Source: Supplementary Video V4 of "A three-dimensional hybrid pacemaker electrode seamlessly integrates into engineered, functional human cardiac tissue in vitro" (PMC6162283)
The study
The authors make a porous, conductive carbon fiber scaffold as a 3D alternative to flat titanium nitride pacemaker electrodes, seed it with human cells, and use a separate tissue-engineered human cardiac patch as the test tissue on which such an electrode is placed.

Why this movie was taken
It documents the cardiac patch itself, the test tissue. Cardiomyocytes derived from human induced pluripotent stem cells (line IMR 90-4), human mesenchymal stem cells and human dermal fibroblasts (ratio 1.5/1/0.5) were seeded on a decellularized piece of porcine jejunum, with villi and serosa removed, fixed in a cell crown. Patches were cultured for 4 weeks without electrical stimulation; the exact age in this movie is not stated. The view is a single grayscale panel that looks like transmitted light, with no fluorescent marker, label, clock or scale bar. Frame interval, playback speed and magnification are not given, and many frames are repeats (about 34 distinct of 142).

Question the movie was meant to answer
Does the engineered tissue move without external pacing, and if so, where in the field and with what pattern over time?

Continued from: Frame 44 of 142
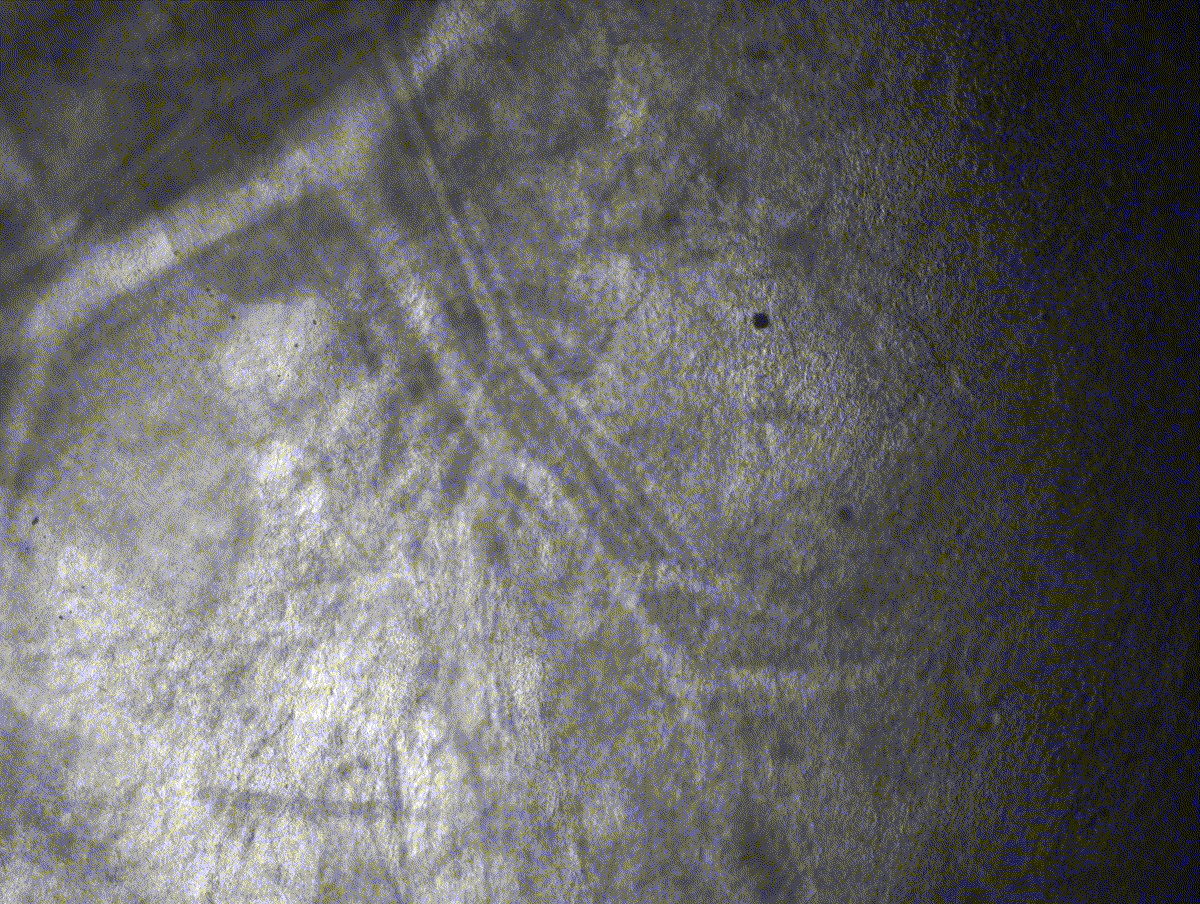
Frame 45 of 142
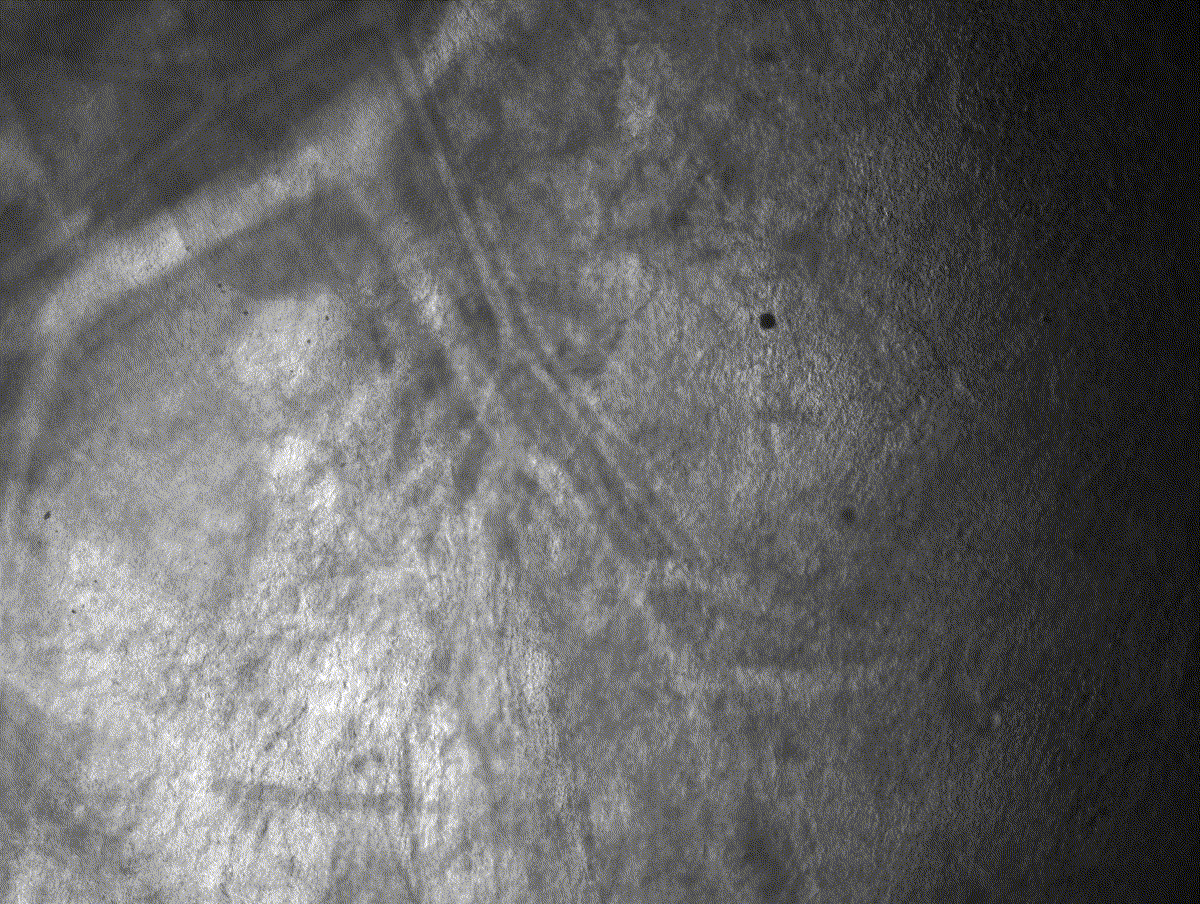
The patch is still shortening in its second beat, but the third inward step is little more than half the second, so its muscle is probably nearing the point where active force and elastic load balance. Cross-bridges are probably still cycling under raised calcium, since nothing has reversed on the streaked side. The streaked tissue and thick band again travel together toward the dark spot, which moves a little under half as far. The fainter spot moves about a fifth as far and the farthest tissue barely, so the broad zone on both sides of the dark spot keeps compressing, to about 8–9%.

The streaked tissue also moves toward the thick band, slightly more in its lower part, whereas the dark spot shows almost none of this sideways motion and the tissue beyond it has begun to slide the other way. The intervening tissue is therefore sheared as well as shortened, or the streaked side rotates slightly about the better-anchored far side. The same obliqueness appeared at this stage of the first beat, which suggests it comes from stable muscle orientation or anchoring. The first beat nearly stopped advancing after three fast steps, so a turnaround soon would show similar contraction timing.

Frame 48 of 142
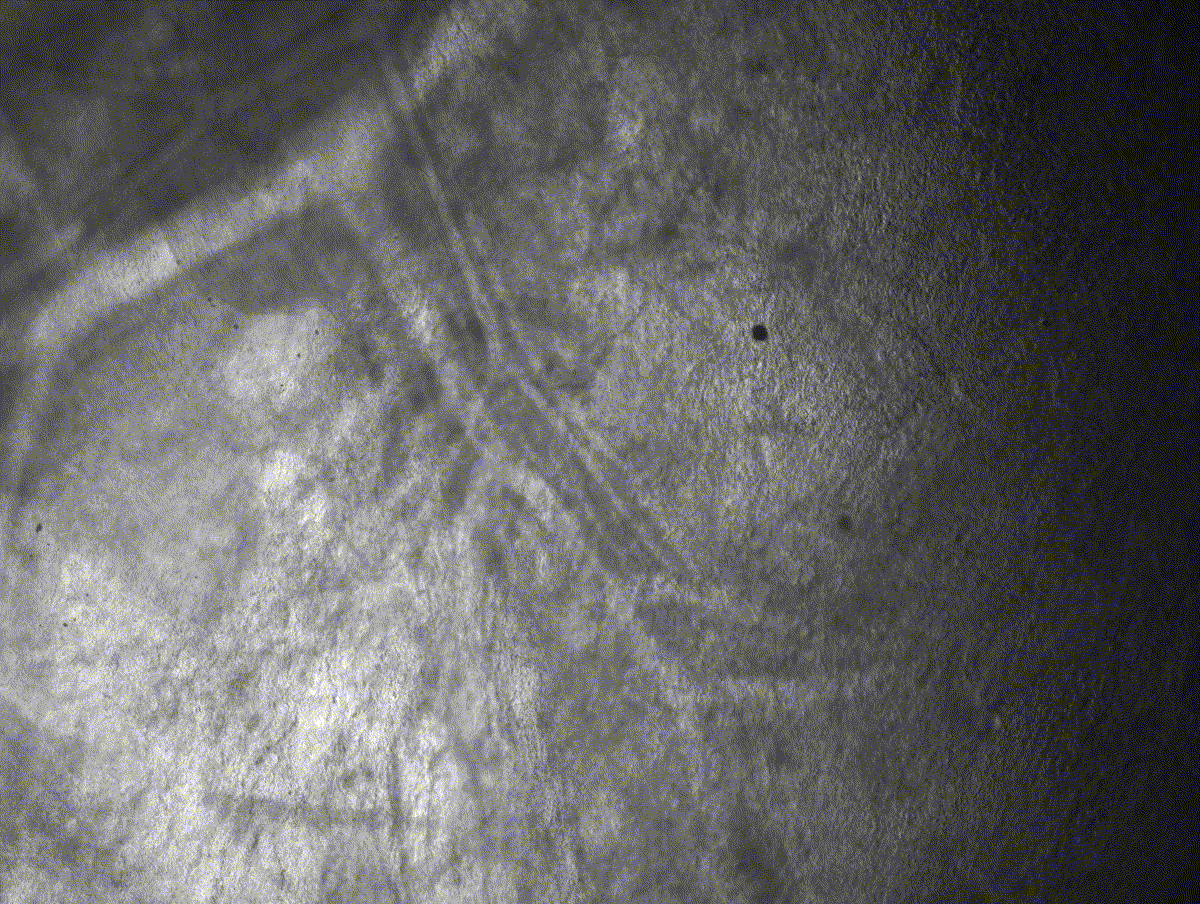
The patch has passed its second peak, and its muscle is probably switching from shortening to relaxation. The streaked tissue first makes one small last advance toward the dark spot, then turns back, and its final step is the largest of the three. By then it is moving away from the thick band's straight part and toward the side where that band curves away. As calcium is cleared, cross-bridges would detach faster than they form, so the stretched matrix begins to win.

Over the whole interval the dark spot moves nearly as far as the streaked tissue, the fainter spot roughly half as far, and the farthest tissue about 20–30% as far. Early strain release again lies mainly beyond the dark spot, and the curved turnaround recurs, which suggests a stable property of fibre direction, anchoring or local timing.

Three fast steps, a stall and a reversal match the first beat, and the two peak displacements agree to about 1%, so contraction timing and size look reproducible. The match to within about a frame fits regular beating, although two onsets give only one interval.

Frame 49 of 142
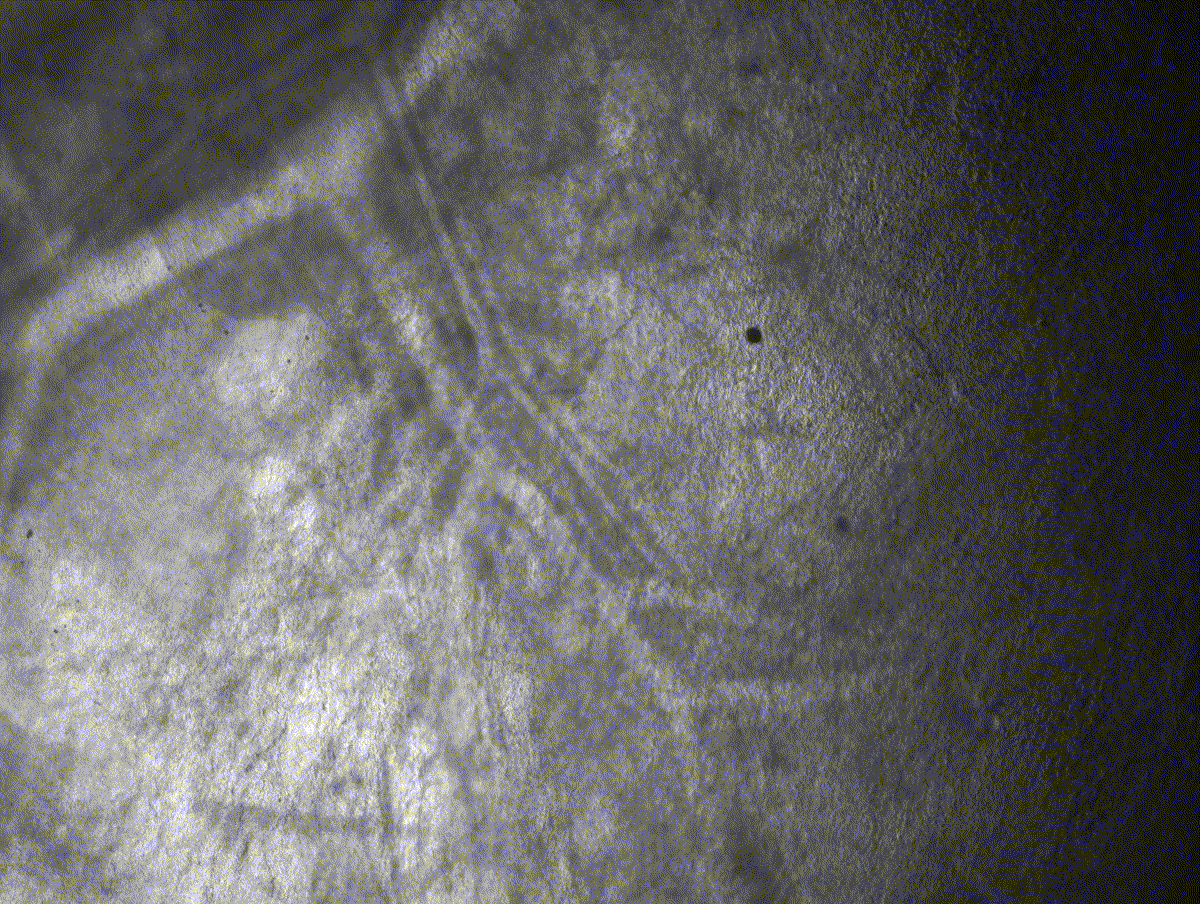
The patch is relaxing from its second beat: its cardiomyocytes are probably losing cross-bridges as calcium is cleared, and the stretched matrix is drawing the tissue back. The streaked tissue and thick band take another full step toward the side where the thick band curves away, with a component away from that band's straight part. The reversal is therefore established, not just a small rebound.

The dark spot now moves a little under 60% as far as the streaked tissue, the fainter spot about a quarter and the farthest tissue almost not at all. Strain release, which began mainly beyond the dark spot, has spread to both sides of it, as at this stage of the first beat. The same shift in two successive beats makes a chance slip of the sheet unlikely. It could mean that tissue beyond the spot begins relaxing slightly earlier, but matrix viscosity or anchoring could produce the same delay, so it does not map the path of excitation.

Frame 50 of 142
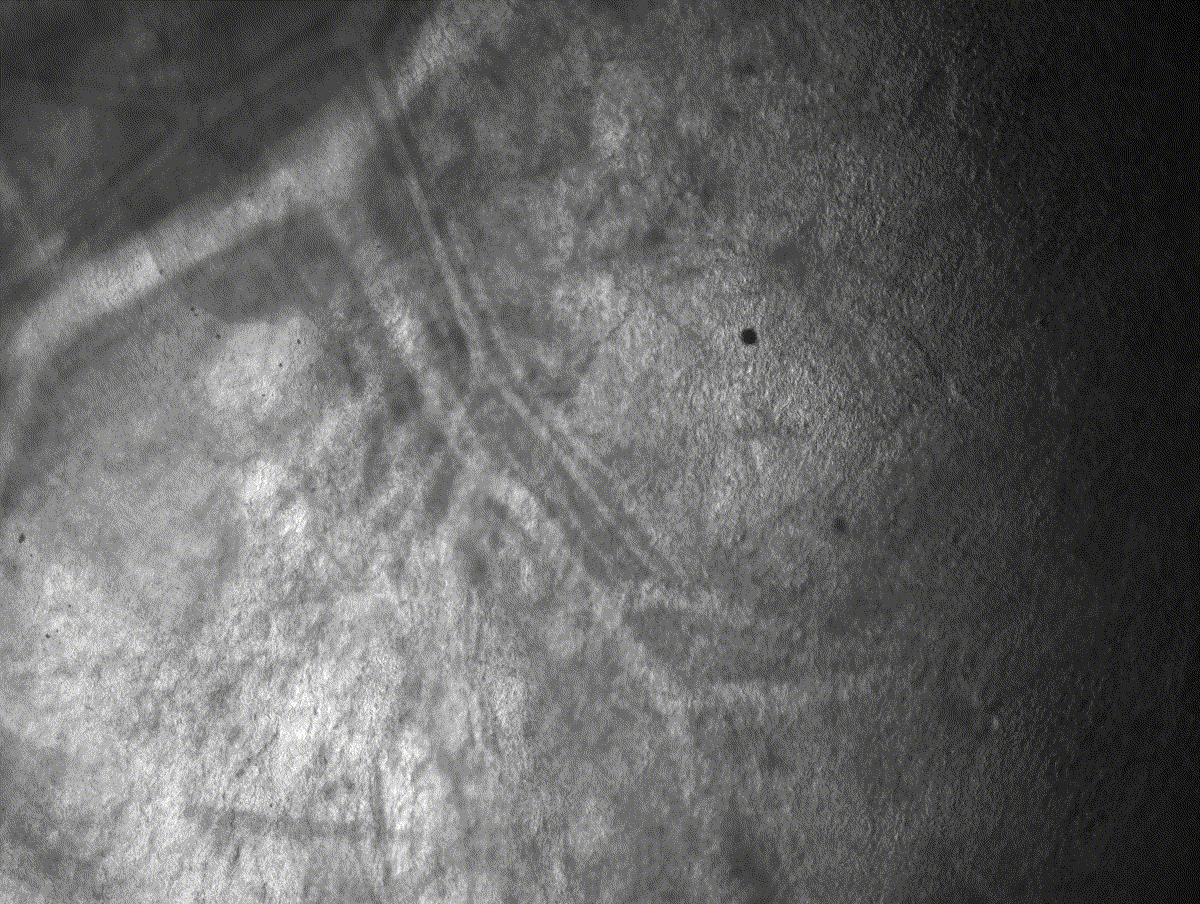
The patch is still relaxing from its second beat, with its cardiomyocytes probably losing more cross-bridges as calcium returns to the sarcoplasmic reticulum and leaves the cells. The streaked tissue, branch point and thick band take another clear step toward the side where the thick band curves away and away from its straight part. The step is about a fifth smaller than the last, so the return has passed its fastest point, as it had by this stage of the first beat.

The dark spot moves a little over half as far as the streaked tissue, the fainter spot about a quarter, and the farthest tissue barely. The zone between is therefore lengthening in nearly the same proportions as at this stage of the first beat, so recoil as well as shortening repeats closely. That supports a stable, mechanically coupled muscle sheet whose compliant streaked side swings against a better-anchored far side. Passive elasticity could impose the same proportions, so they do not show that all its cells relax together.

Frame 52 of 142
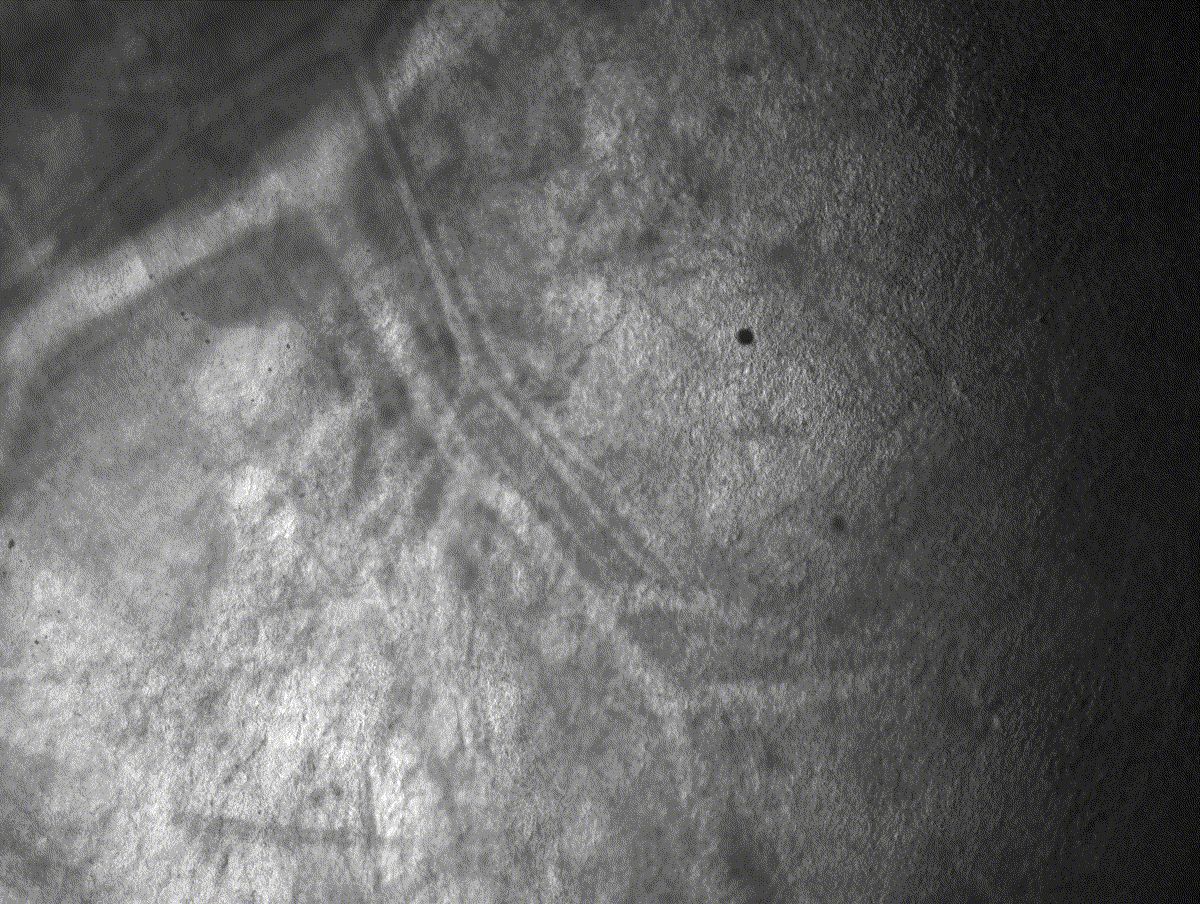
The patch is entering late relaxation of its second beat, with active tension in its cardiomyocytes probably falling low and elastic force from the matrix driving more of the return. The streaked tissue, thick band and upper paired lines take two more steps toward the side where the thick band curves away, and the streaked tissue keeps moving away from that band's straight part. The second step is about two-thirds of the first, the same taper as in the first beat, and rest has not been reached.

The dark spot now moves only about a third as far as the streaked tissue or slightly less, and the lower fork of the diagonal branch also lags. The fainter spot and the farthest tissue have started back toward the side of the thick band's straight part. Tissue beyond the dark spot is almost at its resting length, so lengthening has become concentrated between the streaked side and the spot, as at the same stage of the first beat. Its recurrence makes noise a less likely explanation. Either muscle beyond the spot finishes relaxing earlier, or the tissue near the paired lines is more compliant or viscous; displacement cannot separate these.

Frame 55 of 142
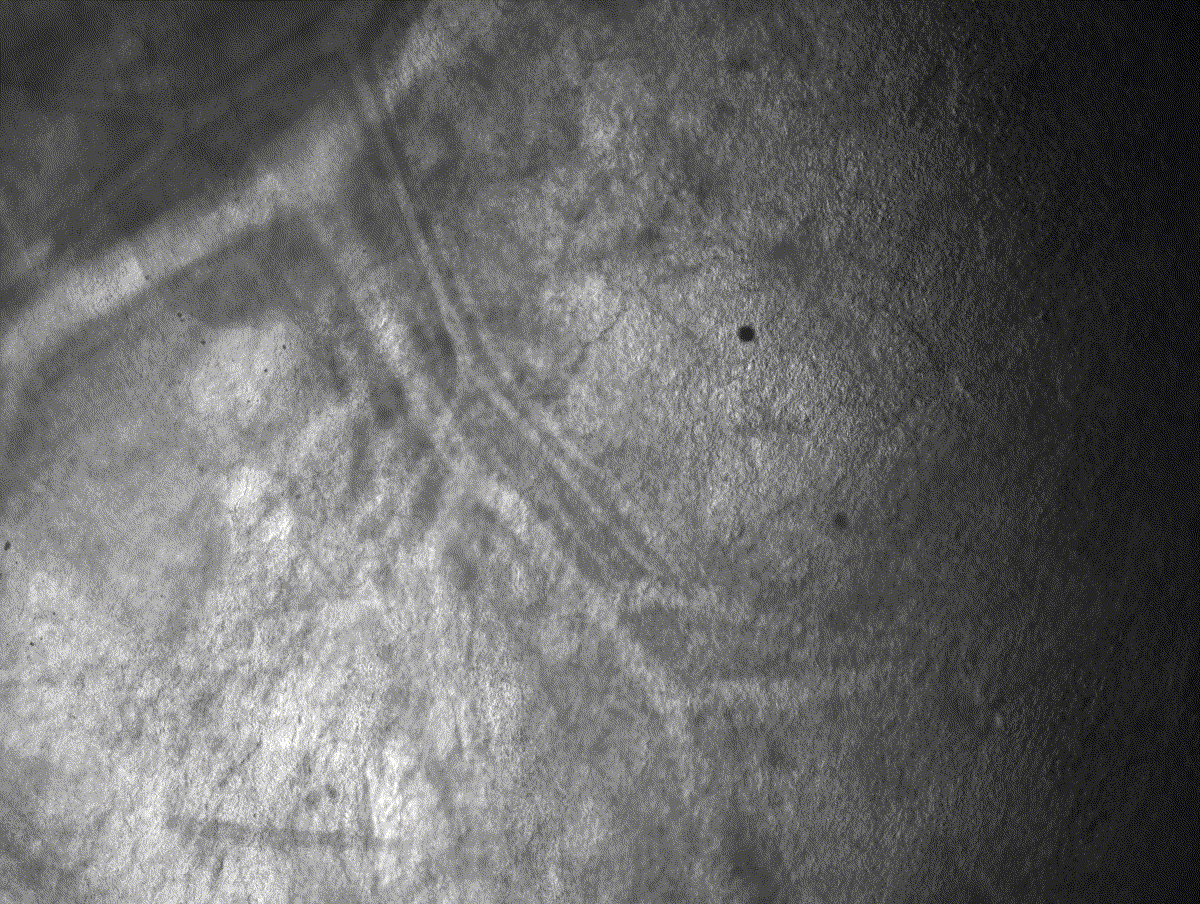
The patch is coming to rest after its second beat: cardiomyocyte tension is probably almost gone, leaving the elastic matrix to complete the return. The streaked tissue takes one more clear step toward the side where the thick band curves away, then a smaller one, then nearly stops, so this recoil tapers off much as the first did.

As the streaked side slows, the dark spot, the fainter spot and the farthest tissue shift back the other way, away from it, by about as much as the streaked tissue still moves. The tissue between is thus still lengthening a little. The same opposite movement closed the first beat, which supports a beat-linked elastic adjustment: the far side is carried past its resting place during recoil and then settles, rather than the whole sheet drifting.

If calcium is back at diastolic levels, spontaneously active cells are probably beginning to depolarize again. A pause like the last, followed by another inward jump, would provide a second interval for judging rhythm.

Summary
This patch is human stem-cell-derived heart muscle on a decellularized jejunal matrix. Spontaneous action potentials probably raise calcium, cardiomyocytes shorten, and the shared matrix carries their force across the sheet. As calcium falls, the stretched matrix pulls the tissue back.

The movie opens on the end of recoil from an earlier beat (frames 1–5), followed by stillness up to frame 17. The first complete beat stirs in frame 18 and jumps at frame 19: three inward steps, the third already smaller, then a peak at frames 21–22 and a return that tapers to rest by about frame 31. The second stirs in frame 42, peaks at frames 45–46 and is nearly at rest by frame 55. Beyond the frames narrated above, three more full beats follow, with large movement from frames 67, 92 and 116, and a sixth is starting when the movie ends. In every beat the streaked side swings by about 5% of the field width, the tissue around the dark spot moves about half as far, and the farthest tissue runs only a small loop. The look-alike frames are the pauses, when the tissue is still; no frames repeat while it moves. With no known frame interval, these are not real durations.

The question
Yes, the patch moves, and no pacing was described. It moves as a regular train of beats: six onsets, 24.2 to 24.5 frames apart, and five complete beats whose peak displacements agree to about 1%. That excludes drift or simple recoil. The regularity fits one stable pacemaker driving a coupled sheet, but the beat rate cannot be calculated. Displacement is largest in the streaked tissue and thick band, intermediate at the dark spot and minimal in the far fine-textured tissue. Shortening is concentrated elsewhere: about 8–9% on both sides of the dark spot, and mostly under 2% within the streaked side. All regions start within the same frame, so the path of excitation cannot be seen, and the largest movement may be passive.

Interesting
1. The streaked tissue moves most but mostly keeps its spacing, except along its margin facing the diagonal branch, which is squeezed by roughly 10% and pleats into fine ridges at each peak. The streaked side may be passively carried by muscle around the dark spot. Moderately sure. Calcium imaging with strain maps, repeated after blebbistatin and with cardiomyocytes stained, would separate active from dragged tissue.

2. In every beat examined closely the streaked tissue curves at the turnaround, and tissue beyond the dark spot recovers half its length one to two frames before the tissue between the spot and the branch point. The far tissue then overshoots its resting place and settles back. Differently timed or oriented muscle, or uneven stiffness and anchoring, could explain it. The pattern is secure, its cause uncertain. High-speed voltage and calcium mapping, then re-clamping the patch in another orientation, would distinguish these.

3. The return takes about twice as long as the inward phase. Slow calcium removal, typical of immature cardiomyocytes in other work (PMC4055054), or viscous drag from matrix and non-muscle cells could explain it. The asymmetry is secure if frames are evenly spaced; its cause is uncertain. Recording force and calcium together at a known frame rate, with isoproterenol and a passive stretch-release test, would help.

